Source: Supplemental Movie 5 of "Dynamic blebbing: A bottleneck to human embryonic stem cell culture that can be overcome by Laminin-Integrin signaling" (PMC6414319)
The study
The authors dissociate human pluripotent stem cells into single cells, replate them and film them in an incubator microscope (Nikon BioStation IM). They study blebs (rounded bulges of the plasma membrane) in healthy and in dying cells, compare cell types, and test cytoskeletal drugs and different coatings of the dish.

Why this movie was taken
The text cites it for Riv9 human induced pluripotent stem cells (iPSC), as a companion to films of human embryonic stem cells and three other cell types. The file's own caption gives no details; the cell line is inferred from the text. The coating is not stated for this movie (probably Matrigel), and no drug is mentioned. Single panel, phase contrast, 10x objective, no fluorescent marker. The printed clock runs from 0 h to 12 h over 361 rounds, so about 2 min per round. A 10 µm scale bar is printed at lower left. Other printed text is microscope settings.

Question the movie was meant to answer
How do the surface, shape and contact with the dish of individual iPSC behave over the hours after plating, and how does this compare with other cell types?

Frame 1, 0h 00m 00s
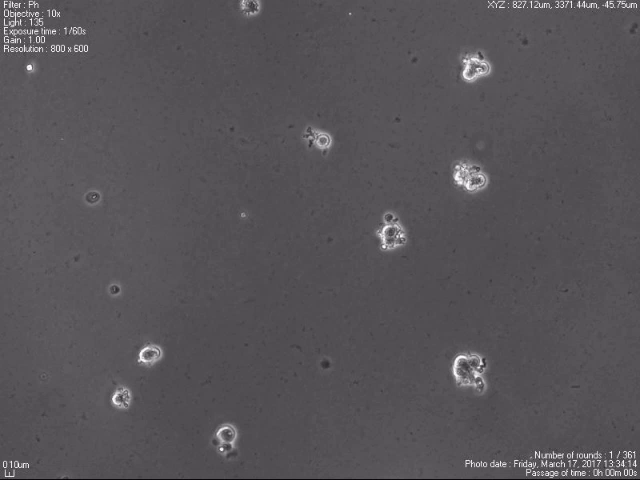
These are human induced pluripotent stem cells, which normally live as a tight epithelial colony, joined by E-cadherin junctions and held to the matrix by integrins. Dissociation removes both kinds of contact. In other work on human pluripotent cells, losing E-cadherin contacts raises Rho/ROCK signalling, so myosin II pulls hard on the actin cortex. Cytoplasmic pressure then pushes the plasma membrane outward wherever it detaches from the cortex or the cortex breaks, forming a bleb. A healthy bleb is retracted when actin and myosin reassemble beneath it, but sustained contraction can lead to apoptosis. The film asks whether each cell calms its cortex, grips the dish and spreads, or keeps blebbing and dies.

At the start, the cells are sparse and none has clearly spread. They remain rounded and thick, which makes their edges phase-bright, and no flat lamella extends onto the substrate. Several carry clusters of rounded protrusions, most clearly the central cell, consistent with a highly contractile cortex. A few smoother cells show fewer bulges, and some lobed groups may be two or three cells still together. Small, dim round bodies are probably cell fragments or dead cells. One frame cannot show whether the blebs retract, so healthy and dying cells cannot yet be separated.

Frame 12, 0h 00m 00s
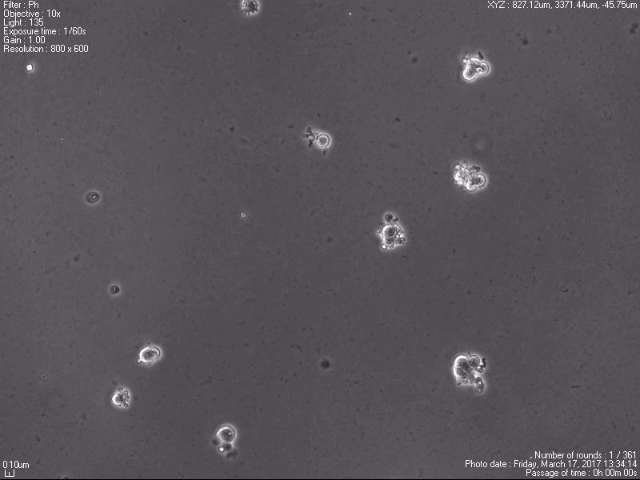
The cells have not had time to do anything here: the printed clock still reads 0h 00m 00s and the round counter still stands at 1, so this is the same exposure repeated rather than a second time point. Every cell keeps the same outline and every protrusion the same place, including the bulges around the central cell and the dark, irregular cluster beside the smooth round cell above it.

That sameness therefore says nothing about whether the cortex is stable, whether blebs have stalled, or whether any cell has gripped the dish. In other cells, one cycle of bleb growth and retraction takes about a minute (PMC4632591). Rounds were taken about 2 min apart, but the film shows only every second one, so its pictures are 4 min apart. It will therefore catch most blebs only once, and persistent blebbing should appear as a reshuffled set of bulges from one picture to the next.

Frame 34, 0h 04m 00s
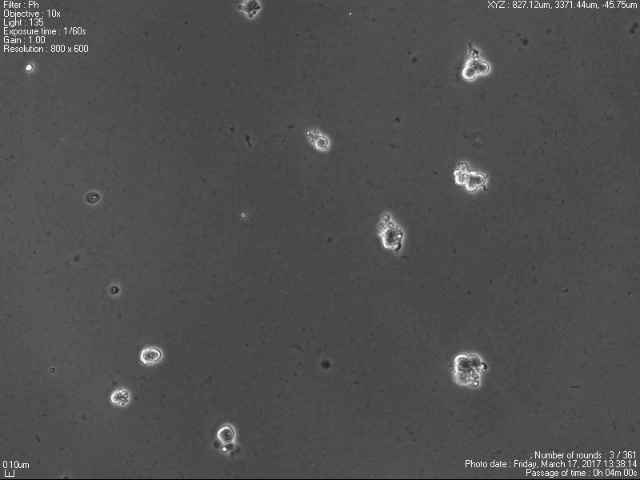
The cells are actively remodelling their cortex: within 4 minutes, most of the bulged cells have replaced one set of protrusions with another. The central cell has lost its ring of separate bulges and drawn out into a longer, irregular body, though a rounded bulge persists at its upper end. The lower-right group has pulled in its hanging lobe and become more compact. The irregular cluster beside the smooth round cell is now a finely beaded projection continuous with it, so it is probably part of that cell's surface rather than debris, although a change in height could add to its altered contrast.

This turnover fits myosin-driven blebbing, with the cortex rebuilding under old blebs while new ones open elsewhere, but two rounds between views hide individual cycles. The small dim bodies barely change, supporting their reading as inert remnants. No cell shows a flat lamella, so contraction still appears to dominate over spreading, and the cells' fates remain open.

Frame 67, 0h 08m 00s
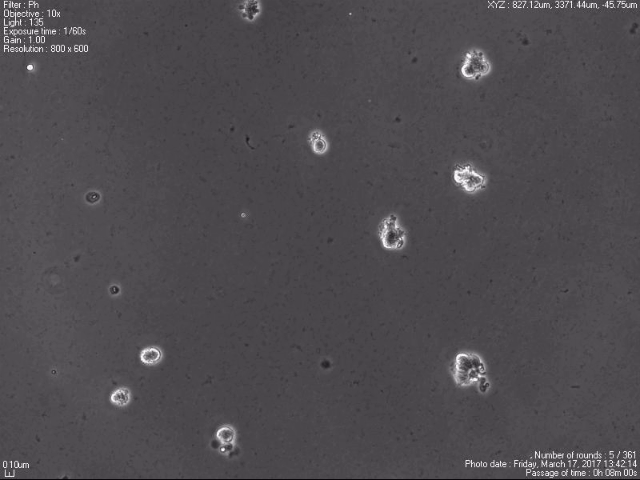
The cortex is still contracting and rebuilding, and several cells have now pulled protrusions back in, so these bulges are at least partly reversible. The central cell has lost the round bleb at its upper end, leaving a knobbly neck, and has shortened the dark tail at its lower side. The upper-right cell has replaced its beaded spike with a broader crown of small bulges. The smooth round cell has drawn its beaded projection into a short cap, which supports the reading that this is its own surface. Its bulges stay on one side, so its cortex is probably weaker or more contractile there.

The lower-right group does the opposite, with a dark, knobbly lobe now hanging from its lower edge; this could be a new protrusion or a shifted attached fragment. The oval cell at lower left keeps its outline, so activity differs between cells. Retraction suggests working actomyosin but does not guarantee survival, and no cell has visibly spread.

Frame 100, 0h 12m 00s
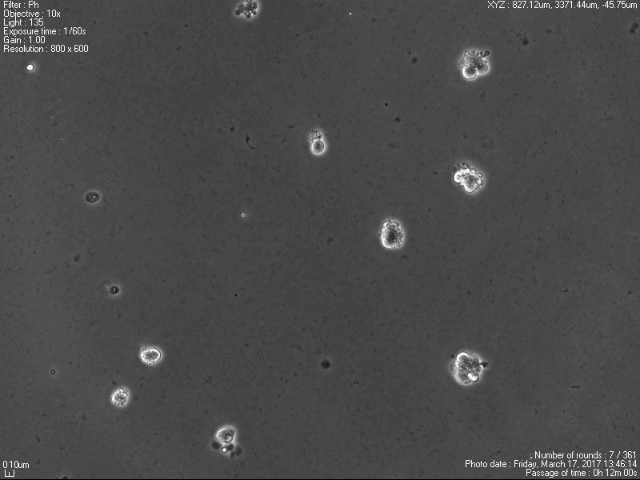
The blebbing cells keep rebuilding their cortex, and the central cell now shows that even a large distortion can be reversed. It has drawn its whole knobbly neck back into a compact oval, leaving only a fringe of small bulges. Renewed actomyosin contraction probably pulled the membrane in, while small detachments continued around the edge. The lower-right group has also lost its hanging lobe, and no freed piece lies nearby. This favours a retracted protrusion over a fragment, although a dark spur now juts from its side.

The smooth round cell has lengthened its beaded cap again from the same end, strengthening the case for a persistently weak or contractile patch there. The upper-right cell bulges into two large rounded lobes at its lower edge, either broad blebs or two adjoining cells. The oval lower-left cell remains quiet. None shows a flat lamella, so retraction has not yet led to visible spreading.

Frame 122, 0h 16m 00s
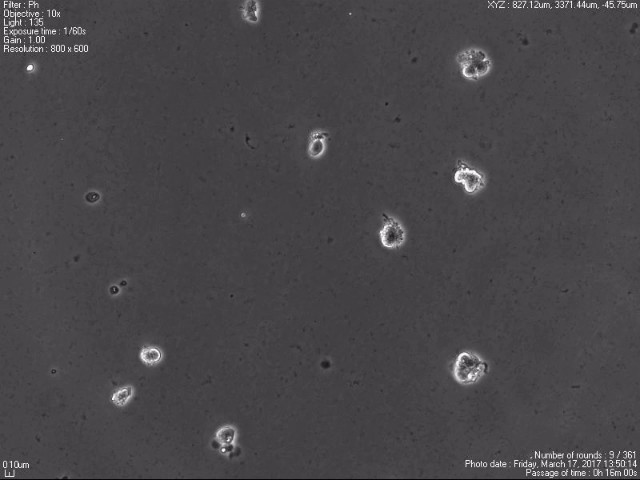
Several cells have pulled in their rounded bulges and become more compact, as expected if actomyosin is reassembling under the blebs and drawing the membrane back. The cell at the top edge has lost its cluster of separate round blebs, and the cell above and to the right of the central one has merged its lobes into a smoother, indented outline. Retraction is not calm, though: the central cell has sent out a thin, knobbly projection from the end where its neck was, probably a recurring weak site in its cortex. The smooth round cell has become oval beneath a shorter, tilted cap.

The lower of the two lower-left cells has changed from round to angular and elongated. Uneven contraction or a first local grip on the dish could do this, but no flat lamella shows. A small body now lies beside one of the dim remnants; it probably drifted in, so this is not evidence of life. The dark bodies under the bottom cell barely change, unlike active blebs.

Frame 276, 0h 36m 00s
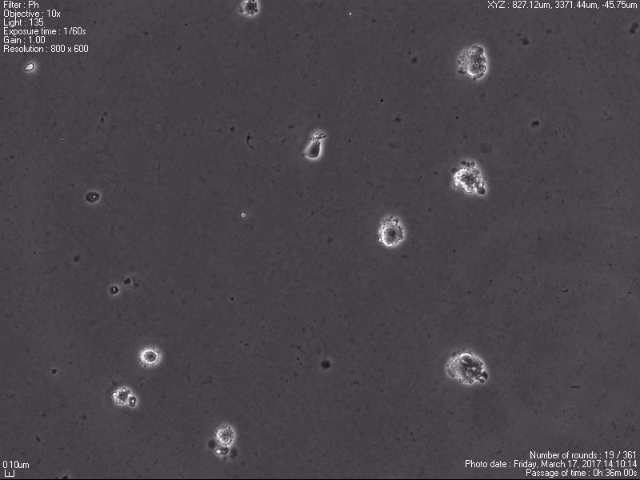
The cells are diverging: most still bleb, while the smooth round cell has begun a slower, one-way shape change that looks like early attachment. Over 20 minutes it has tapered steadily into a flask, with a broad, darker base opposite its beaded cap. Its duller base suggests thinning, probably as integrins grip the matrix, but no clear lamella shows yet.

The central cell withdrew its knobbly projection, then pushed out a large bleb from the same end and reabsorbed it within about 4 minutes, supporting a recurring weak site in a cortex that can still repair itself. Its upper-right neighbour differs, keeping dark bulges at its lower edge for over 10 minutes, so retraction there may be slower or repeatedly outpaced.

The lower-right group now has a broad, grainy margin, either crowded blebs or early spreading. The angular lower-left cell rounded up again and grew a side bulge, so its earlier shape was probably transient contraction rather than a lasting grip. Its quiet oval neighbour has rounded and gained a fine fringe.

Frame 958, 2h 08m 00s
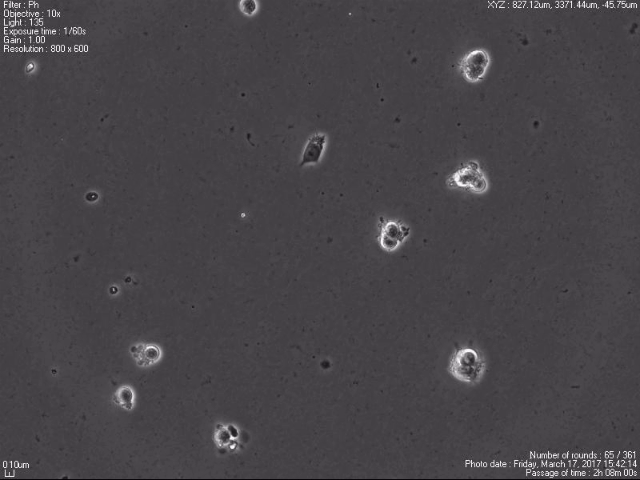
The flask-shaped cell has crossed from contraction to spreading, the first clear case here. Over 92 minutes it widened gradually into a flat, angular cell; its body lost most of its phase-bright rim, and late in the interval a pointed corner drew out from its base. Integrin adhesions are probably now anchoring actomyosin, so tension pulls against the dish rather than squeezing out blebs. Its remaining knobs still sit at the former cap end.

Its neighbours remain rounded, though some are calmer. The upper-right cell bulged heavily until about 1h 28m, then became smoother with brief relapses. The lower-right group kept a ring of blebs for about an hour, then briefly showed a smooth, dark flap, either a broad bleb or failed spreading. The central cell has had two lobes since about 1h 16m; a cortical constriction, two cells pressed together, or even division could do this. The quiet oval cell has blebbed since about 0h 52m, so quietness was not a lasting state.

The bottom cell cycled between states: it blebbed all over from about 0h 40m to 1h 20m, became a smooth sphere by 1h 36m, and blebs again now. Through all this the bright bead and the blurred dark bodies beside it kept their form and only shifted with it, so they are probably inert material attached to the cell rather than its blebs.

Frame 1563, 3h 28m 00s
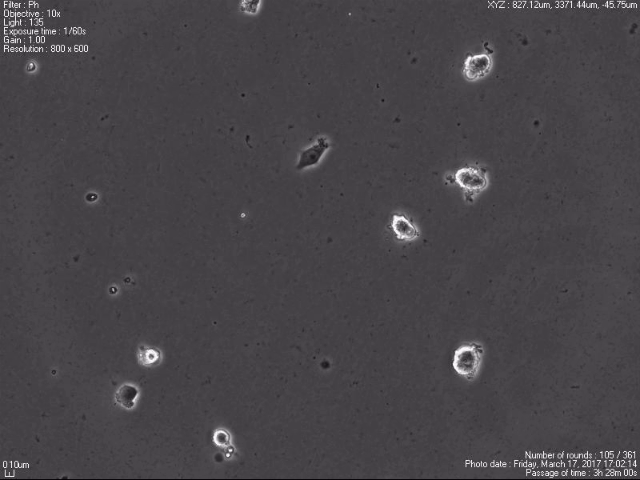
The first spreading cell has kept its grip, while most others still fail to convert contraction into attachment. The former flask cell progressively drew into a flat diamond with opposite points and held that shape for at least 40 minutes, as expected if adhesions at both ends resist actomyosin tension. Knobs persist at its old cap end, so local blebbing can probably coexist with spreading.

The central cell kept its waist for about another hour, then closed into one oval outline by 3h 12m. This favours a reversible constriction over division, although two dark halves still showed inside until about 3h 20m, so two cells pressed together remain possible. The lower-right group lost its broad margin, regained it, then withdrew it again, suggesting extensions that never anchor securely.

The upper of the two lower-left cells pulled in its side blebs and stayed a smooth, bright sphere for about 45 minutes, until bulges returned at 3h 28m, so calming its cortex did not bring spreading. The cell at the top edge, also smooth until 3h 24m, has just broken into lobes. The lower of the lower-left pair has broadened and darkened, probably flattening onto the dish, although membrane damage could also lower its phase contrast.

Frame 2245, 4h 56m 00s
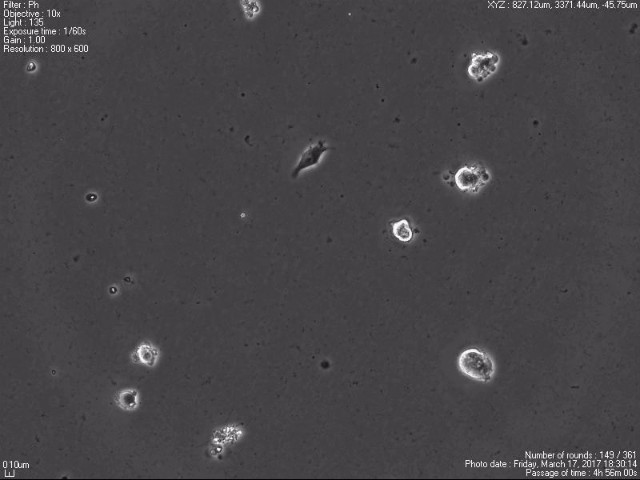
The cells' fates now separate further, and three probably enter apoptosis by the same path: a long calm as a smooth sphere, then sudden, violent blebbing. The cell at the top edge broke into lobes at 3h 28m and was a cluster of beads by about 4h 04m, changing little since. The bottom cell stayed a smooth sphere until 3h 52m, erupted at 3h 56m, kept a rounded body beside its beads until about 4h 24m, and was beaded throughout by 4h 36m. Its beads, unlike its neighbours' blebs, are not drawn back, as expected if the cortex can no longer rebuild. The upper of the two lower-left cells has thrown out and reshuffled large lobes ever since 3h 28m, so its cortex still works. In other cells, caspase-cleaved ROCK1 drives such blebbing (PMC8087448), but nothing here reports caspases.

The spread cell withdrew its lower point by about 4h 00m, then re-extended it and stretched into a spindle, so its adhesions probably turn over while it keeps its overall grip. The lower-right group lost most of its surface knobs and became smooth and rounded, then oval with small bulges at one end; its cortex has calmed without flattening. The central cell still pushes out and retracts blebs, now at different sites.

The lower of the two lower-left cells became lobed by 4h 12m, then compact, so the flattening I suggested was not lasting and may have been a broad bleb.

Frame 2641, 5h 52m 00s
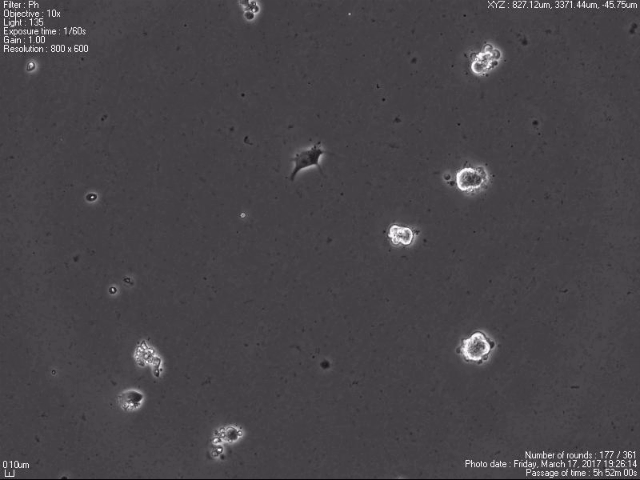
Calm proves temporary again: the lower-right group stayed a smooth oval until about 5h 08m, then contracted and was covered in bulges by 5h 16m. It put out a dark, beaded projection at 5h 24m and withdrew it within 4 minutes, so its actomyosin can still recover membrane. While blebbing it also began to move bodily, by about 20 µm toward the neighbour above it, as a weakly anchored group could. The central cell likewise pulled in a bleb cluster and stayed smooth until about 5h 36m, then became two-lobed; a broad bleb or renewed constriction seems likelier than division, given its earlier reversal.

The spread cell has broadened from a spindle into a many-pointed shape with fine extensions, probably adding adhesions in new directions while keeping its grip. The lower of the two lower-left cells has darkened and flattened again since about 5h 44m, with a pointed edge, so it may be trying a second time to attach.

Its upper neighbour has now broken into a beaded, trailing cluster, either violent blebbing or early apoptosis. The bottom cell, by contrast, has regained a rounded body beside persistent beads, which weakens my claim that its beads are never drawn back but does not establish recovery.

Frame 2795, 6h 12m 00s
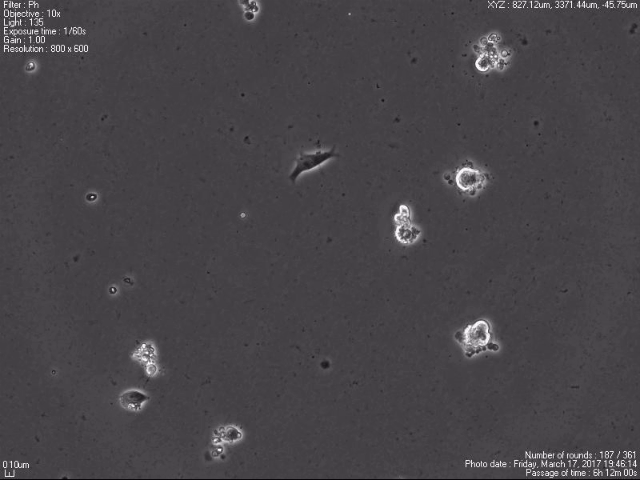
The spread cell is now polarising along one axis: it withdrew its fine side extension by about 6h 08m, drew out a new point at its upper end and narrowed into a spindle. Its many-pointed shape was therefore transient, probably because the side adhesions released while those at the two ends carried the load. The lower of the two lower-left cells stays dark and flat with a lasting point at one side, so its second attempt at attachment is holding so far.

The central cell still contracts without anchoring. Its lobes changed number and direction within minutes, then formed a small upper lobe on a narrow neck above a knobbly body. This shifting, unequal shape argues further against division and suggests cytoplasm squeezed through a contractile constriction. The lower-right group smoothed by 6h 00m, then pushed out a row of dark bulges along its lower edge by 6h 12m, still edging toward the neighbour above.

The upper-right cell has loosened into scattered beads around one bright sphere, through either violent blebbing or early apoptosis. The upper lower-left cell has split into a bead cluster and a small sphere that now change little. The bottom cell's beads also barely changed, so it has probably lost cortical activity, which again favours death.

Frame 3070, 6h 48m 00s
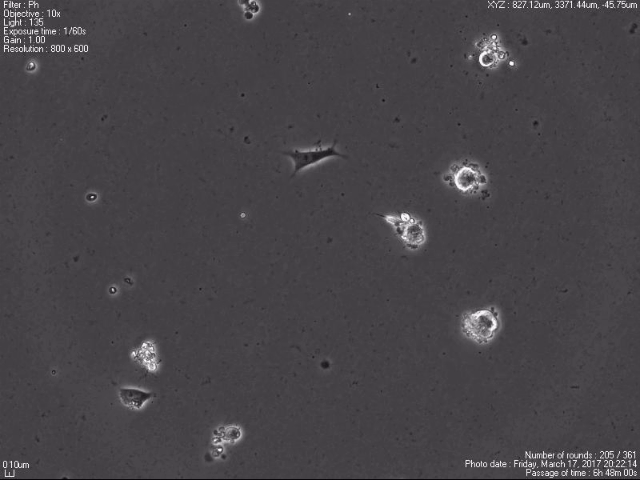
A second cell is now securing its grip on the dish, and the central cell may be starting to. The lower of the two lower-left cells kept its dark, flattened body throughout these 36 minutes and drew one end into a sharper point, so this spreading looks more durable than its earlier, lost flattening. The central cell put out several thin, straight spikes from its upper lobe by 6h 24m to 6h 28m. By 6h 36m they had given way to one tapered projection, still present 12 minutes later. That shape and persistence suggest actin-based protrusion with a tip adhesion rather than a bleb, although its body still bulges.

The spread cell did not stay a spindle: it extended a fine process, broadened into several points by 6h 40m, then lengthened again, so its polarity remains provisional while its adhesions turn over.

The lower-right group keeps swapping bulges without anchoring, and since about 5h 12m it has shifted by roughly its own diameter, about 50 µm, as a rounded, blebbing mass. The upper-right cell has had a bright bead apart from its cluster since about 6h 24m, possibly an apoptotic body. The upper lower-left cell's beads have hardly rearranged since about 6h 36m, so it too has probably died. The bottom cell's beads remain static, still favouring death.

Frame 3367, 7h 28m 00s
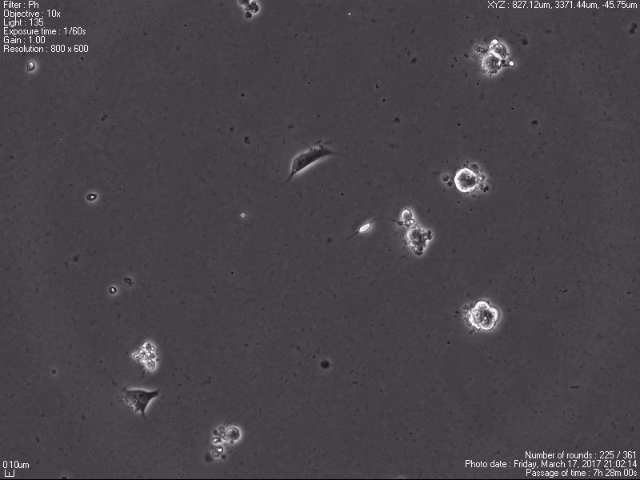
The central cell is pulling itself apart rather than anchoring as a whole. Its tapered projection moved away as a small, bright spindle, quickly until about 7h 08m and then slowly, led by a fine process and trailing a thin thread. The main body kept blebbing in place, with a rounded lobe on its neck. Adhesions at the leading tip probably pulled against this portion of cytoplasm and stretched the link into a membrane tether. The thread ran nearly straight at 7h 16m but has since bowed, so it is probably now slack or stuck to the dish. The spindle may be a motile fragment without a nucleus, though a small attached cell is possible; its thread has not visibly broken.

The lower of the two lower-left cells drew out a third point with concave edges between, strengthening the case for durable adhesion under tension. The first spread cell kept its forked end until 7h 24m, then within 4 minutes lost one point and became a smooth crescent, probably by releasing an adhesion.

The upper-right cell's beads have given way to two larger rounded lobes, weakening my suggestion of apoptosis. The bottom cell and the upper lower-left cluster remain almost static.

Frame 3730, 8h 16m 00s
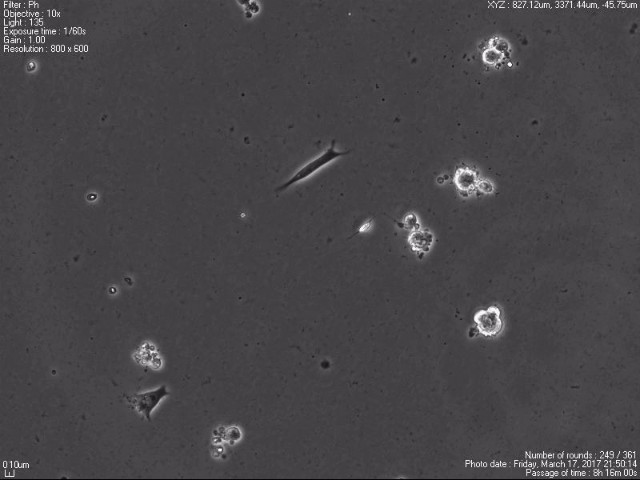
The central cell and its spindle are probably losing their last link. The thread between them became fainter and beaded and now shows a gap on the spindle's side, leaving a fine stub on the spindle and a longer piece running to a dark spur on the cell's upper lobe. The tether has either broken or thinned beyond what this objective resolves. The spindle hardly moved in these 48 minutes, so its own adhesions probably hold it. The lack of recoil is weak evidence, because the thread was already bowed and kept its arched path, as if slack or stuck to the dish. The main body keeps exchanging blebs.

The first spread cell broadened briefly around 7h 44m, then stretched from a crescent into a spindle about 40% longer, with a fork at one end. Tip adhesions probably carry tension along its axis while that end probes for new contacts. The lower of the two lower-left cells also extended one corner, reshaping without losing its grip.

The central cell's upper-right neighbour repeatedly remodels a side bulge, and the lower-right group has kept paired upper lobes since about 7h 52m; neither has flattened. The bottom cell remains static.

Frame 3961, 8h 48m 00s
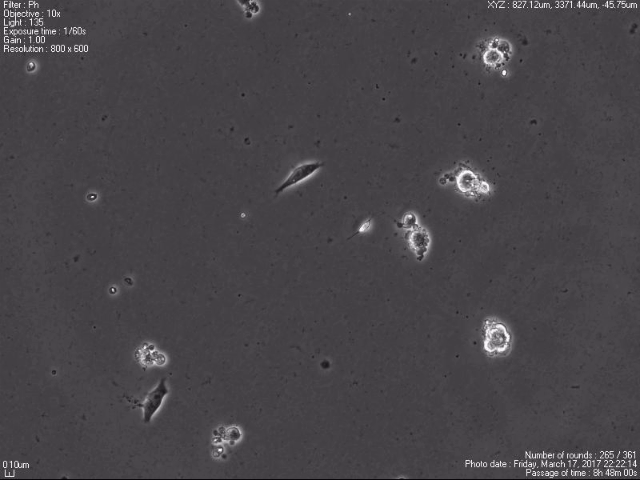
The first spread cell is reversing its elongation by letting go at one end. Its fork was gone by 8h 20m, and that end then pulled back until the cell was about a third shorter, while the opposite tip barely moved. Front adhesions probably released under actomyosin tension while the other end held. A side point grew by 8h 40m but was gone 8 minutes later, so new protrusions still fail to mature.

The lower of the two lower-left cells has changed from a triangle to a spindle, leaving fine beaded strands beside its withdrawn corner, probably retraction fibres still stuck to the dish.

The lower-right group lost its paired lobes, swapped bulges around its edge and drifted gradually by about half its width, as expected of a contractile, weakly anchored group. The central cell's neighbour drew its round side lobe into a ragged point, then rounded it again.

The small spindle stays put and no link to the central cell has reappeared, supporting a broken tether. The bottom cell remains static.

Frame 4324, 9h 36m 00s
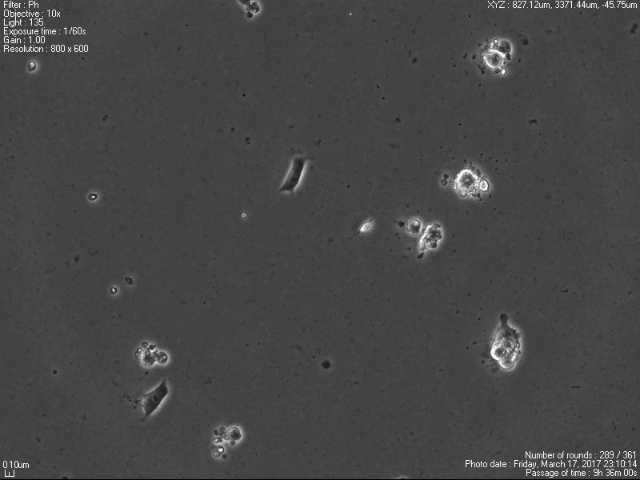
The lower-right group may finally be converting contraction into attachment. It drew in most of its knobs to become a smooth, lobed body by 9h 04m to 9h 12m, then put out a dark side flap around 9h 20m. By 9h 28m it had sent out a projection from its upper end, which has since widened into a thin, tapered extension. New tip adhesions could be holding this end while the bright, rounded lobes remain contractile at the other, but its earlier extensions were withdrawn, so persistence is the test.

The first spread cell has turned its axis: its upper end forked, one branch apparently took over, and the cell lengthened along a steeper line before shortening into a blunt-ended band. Selective adhesion release probably steers it. The lower of the two lower-left cells broadened again, still attached.

The central cell's body now lies beside its upper lobe with no clear neck between them, perhaps another fragment separating, though overlap could hide a link. The spindle stays put and the bottom cell remains static.

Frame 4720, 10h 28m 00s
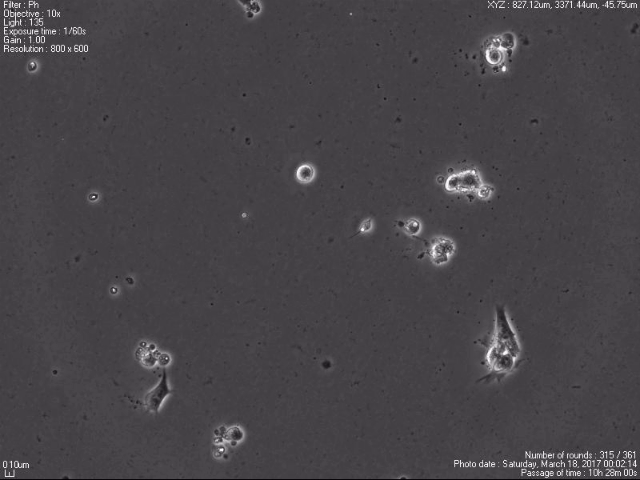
The first spread cell has abruptly given up its spread shape, probably to enter mitosis. It was still a long spindle at 10h 00m, shortened by 10h 12m, and became an oval and then a smooth, phase-bright sphere over the next 16 minutes. In other cells, mitotic entry loosens adhesions while a stiffening actomyosin cortex and internal pressure round the cell. Its bleb-free surface fits this better than apoptosis, but simple detachment remains possible; division would decide it.

The lower-right group is passing the persistence test. Its upper extension lengthened and broadened at its base, a side flap came and went, and by 10h 20m to 10h 28m pointed processes had appeared at the opposite end. Adhesions at both ends probably now share the tension, although its lower body remains thick.

The central cell's body moved away from its upper lobe, revealing a thin strand between them, so overlap probably hid a link earlier. Both parts remain rounded. The bottom cell stays static.

